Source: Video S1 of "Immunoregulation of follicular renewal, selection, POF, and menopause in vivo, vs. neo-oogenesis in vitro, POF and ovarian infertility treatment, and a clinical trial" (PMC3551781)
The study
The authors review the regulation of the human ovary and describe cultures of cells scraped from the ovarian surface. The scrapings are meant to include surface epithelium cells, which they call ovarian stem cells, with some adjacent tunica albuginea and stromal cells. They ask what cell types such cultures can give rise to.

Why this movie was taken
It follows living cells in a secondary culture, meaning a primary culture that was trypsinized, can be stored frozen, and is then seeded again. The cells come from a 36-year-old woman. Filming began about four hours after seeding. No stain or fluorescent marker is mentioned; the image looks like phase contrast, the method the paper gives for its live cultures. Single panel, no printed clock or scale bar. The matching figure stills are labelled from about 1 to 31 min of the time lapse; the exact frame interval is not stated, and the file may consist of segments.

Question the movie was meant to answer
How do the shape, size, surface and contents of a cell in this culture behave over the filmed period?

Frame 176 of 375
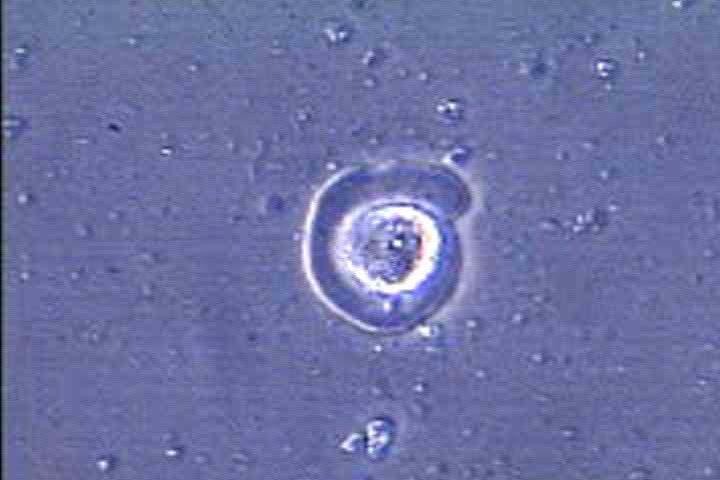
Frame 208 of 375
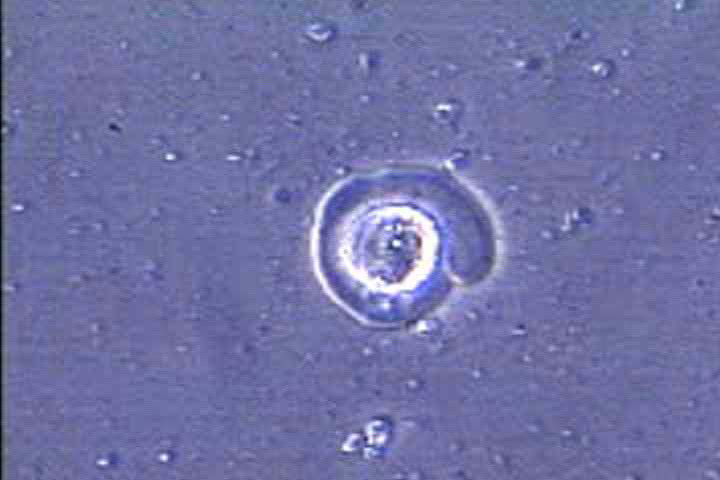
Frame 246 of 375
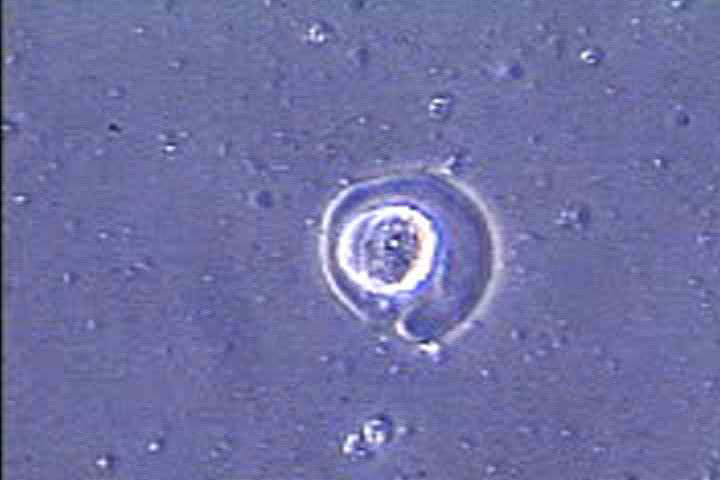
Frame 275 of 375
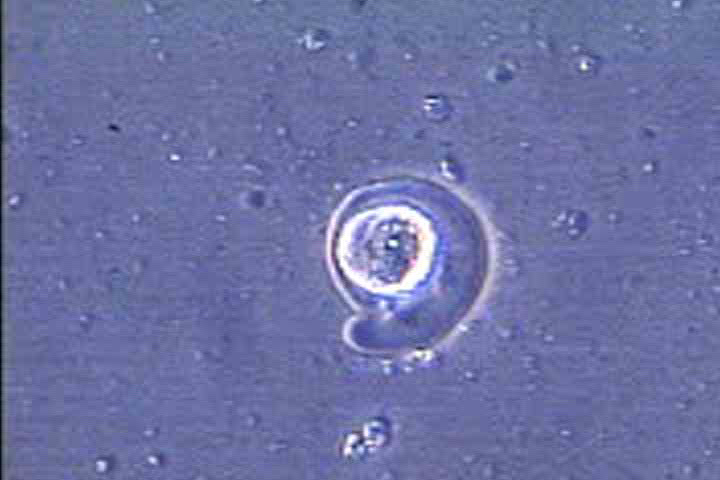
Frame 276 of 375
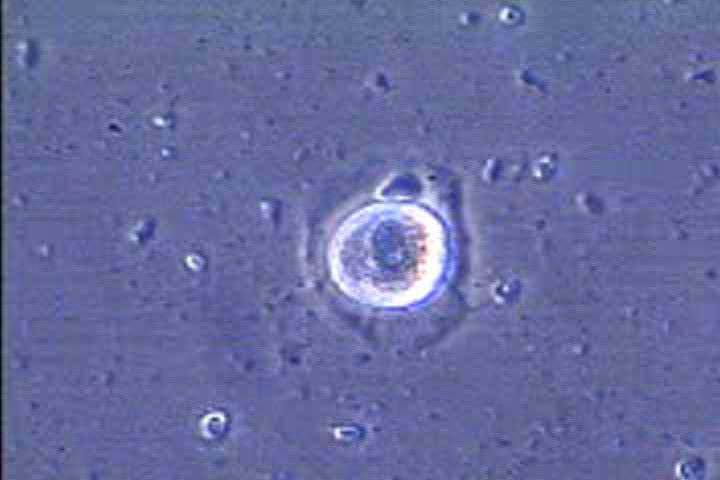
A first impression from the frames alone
The boundary left behind the advancing tip fades within an uncut segment. Seen: at 214-225 a bright crisp border separates the lobe from the old margin beneath it. From about 236 this border weakens from behind while the tip keeps a sharp edge, and by 275 lobe and body zone blend. Inference: the old cortex, or folded old membrane, may be dismantled a fixed delay behind the front, which would let the lobe draw on body cytoplasm continuously. The summary placed the loss of seams in a cut, but this looks like the same process caught live.

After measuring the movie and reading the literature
A travelling bleb loses part of its seam
In one rounded ovarian-surface cell, part of the bright line trailing a creeping bulge is lost within about ten frames, while one neighbouring, slightly older stretch of the same line remains.

What cannot be decided comes first: this is one event in one unlabelled cell, without depth, membrane or actin images, so the cause of the fading is untested. The paper's two other movie files are one surgical film and offer no second case.

A freshly seeded ovarian-surface cell is rounded, and a dark, blunt lobe runs clockwise around it like a travelling bleb. The first reader saw the bright line between lobe and older cell edge disappear behind the tip and suggested that old cortex is dismantled at a fixed delay.

The fading is partly as described. The clip from frame 176 to 275 is uncut and in steady focus. The border trails the tip by 25-40 degrees until about frame 230 and is then lost beyond about 132 degrees. Sector 132-138 falls to 0.37 of its strength, in the same direction in all nine filter and band settings. Sector 139-145 falls too, although part of that is the tip itself passing. The slightly older sector 123-131 keeps 0.84 about 50 frames after the tip has passed. Younger border therefore goes while this older stretch stays, which one constant delay does not predict.

Two measurements weaken that argument. My first version said that the still older border at 104-122 degrees persisted; moving the measuring band shows that this score included the halo of the cell body. Without it, sector 113-122 falls to 0.54, and its line drifts inward towards the halo, which agrees with some weakening from behind. Clean persistence is thus seen in one of three older sectors. Radial profiles could not tell a cleft closing from one opening.

The change coincides with the tip reaching debris on the old margin and re-emerging as a small bulge; with one event this may be chance. Afterwards three of three clean sectors show little border. Seams in two other segments of the film last for 50 frames, so seams do not decay as a rule. I prefer a geometric explanation: the lobe first overhangs and leaves a cleft, then its base widens and it runs flush. A local opening of old cortex, or an intact edge hidden by matching thickness, remains possible.

The paper presents the cell as a developing oocyte with "cytoplasmic eruptions"; its text and Figs. 13-15 do not mention this border. The nearest work I opened reports degradation of the old cortex, the actin scar, under Dictyostelium blebs, and dissociated human cells are known to bleb before attaching. What is left is a small descriptive case of known bleb behaviour, of low interest.

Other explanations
1. Old cortex dismantled a fixed delay behind the front (the reader's reading). For: old cortex is degraded under blebs in other cells; sectors 132-138 and 113-122 both lose contrast. Against: 123-131, older than 132-138, keeps 0.84 after about 50 frames while 132-138 falls to about 0.4 within about 15-20, so one constant delay does not fit. This rests on one clean sector. Fixed delay about 0.07; local cortex or membrane opening without a fixed delay about 0.2.
2. The lobe slides over or under an intact margin, and matching thickness hides the edge. For: phase contrast reports optical path and there is no z-stack. Against: seams elsewhere stay visible for 50 frames. About 0.15.
3. Border moves inward and merges with the body halo. For: ridge radius at 113-122 goes from 57 to 53 px. Against: at 132-145 no displaced ridge is found in any of three bands to 85 px. Explains the older sectors, not the main loss; about 0.05 as the whole explanation.
4. Refocus, drift, splice or debris masking. Against; the loss lies outside the debris and lasts to 275. About 0.03.

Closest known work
Nearest: PMC5532237 (opened for passages). Dictyostelium blebs leave the old cortex as an F-actin scar that is degraded while new cortex forms. Same: a boundary under a bleb can vanish. Differs: actin-labelled amoeba, not a lobe running round a human cell. Left as new: only an unlabelled description of uneven seam loss in 1 cell.
PMC12699424 (opened, abstract only): old cortex is completely degraded; its rate modulates bleb size.
PMC6414319 (opened for passages): dissociated human stem cells and other cells bleb before attaching; cortical actin is ruptured beneath blebs. Differs: no travelling seam in the passages read.
PMC4632591 (opened for passages): model of blebs with old and new cortex, citing peeling at the neck; no seam measured.
PMC3989058 (opened; passages on cortex disruption and neck, none on circus movement) and PMC4328143 (opened): no match for circus or rotating movement.
PMC4395349 (search result only): cryoprotectant-induced blebs.

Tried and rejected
Rejected: focus, drift and splice; a single constant lag, now on one clean sector only. Withdrawn: persistence of 104-122 deg, because the score there depended on including the body halo at 53-54 px. Tried without result: radial profiles to tell cleft closing from opening. The bootstrap resamples frames within one event, so it gives frame noise only, not variation between cells. The late rise 15-25 deg behind the tip was put down to a fixed granule. Not converted to seconds: frame interval unknown. A check ran out of memory and the first tip fit failed; both were rerun. Searches gave no paper measuring such a seam; older classics are probably outside this library.

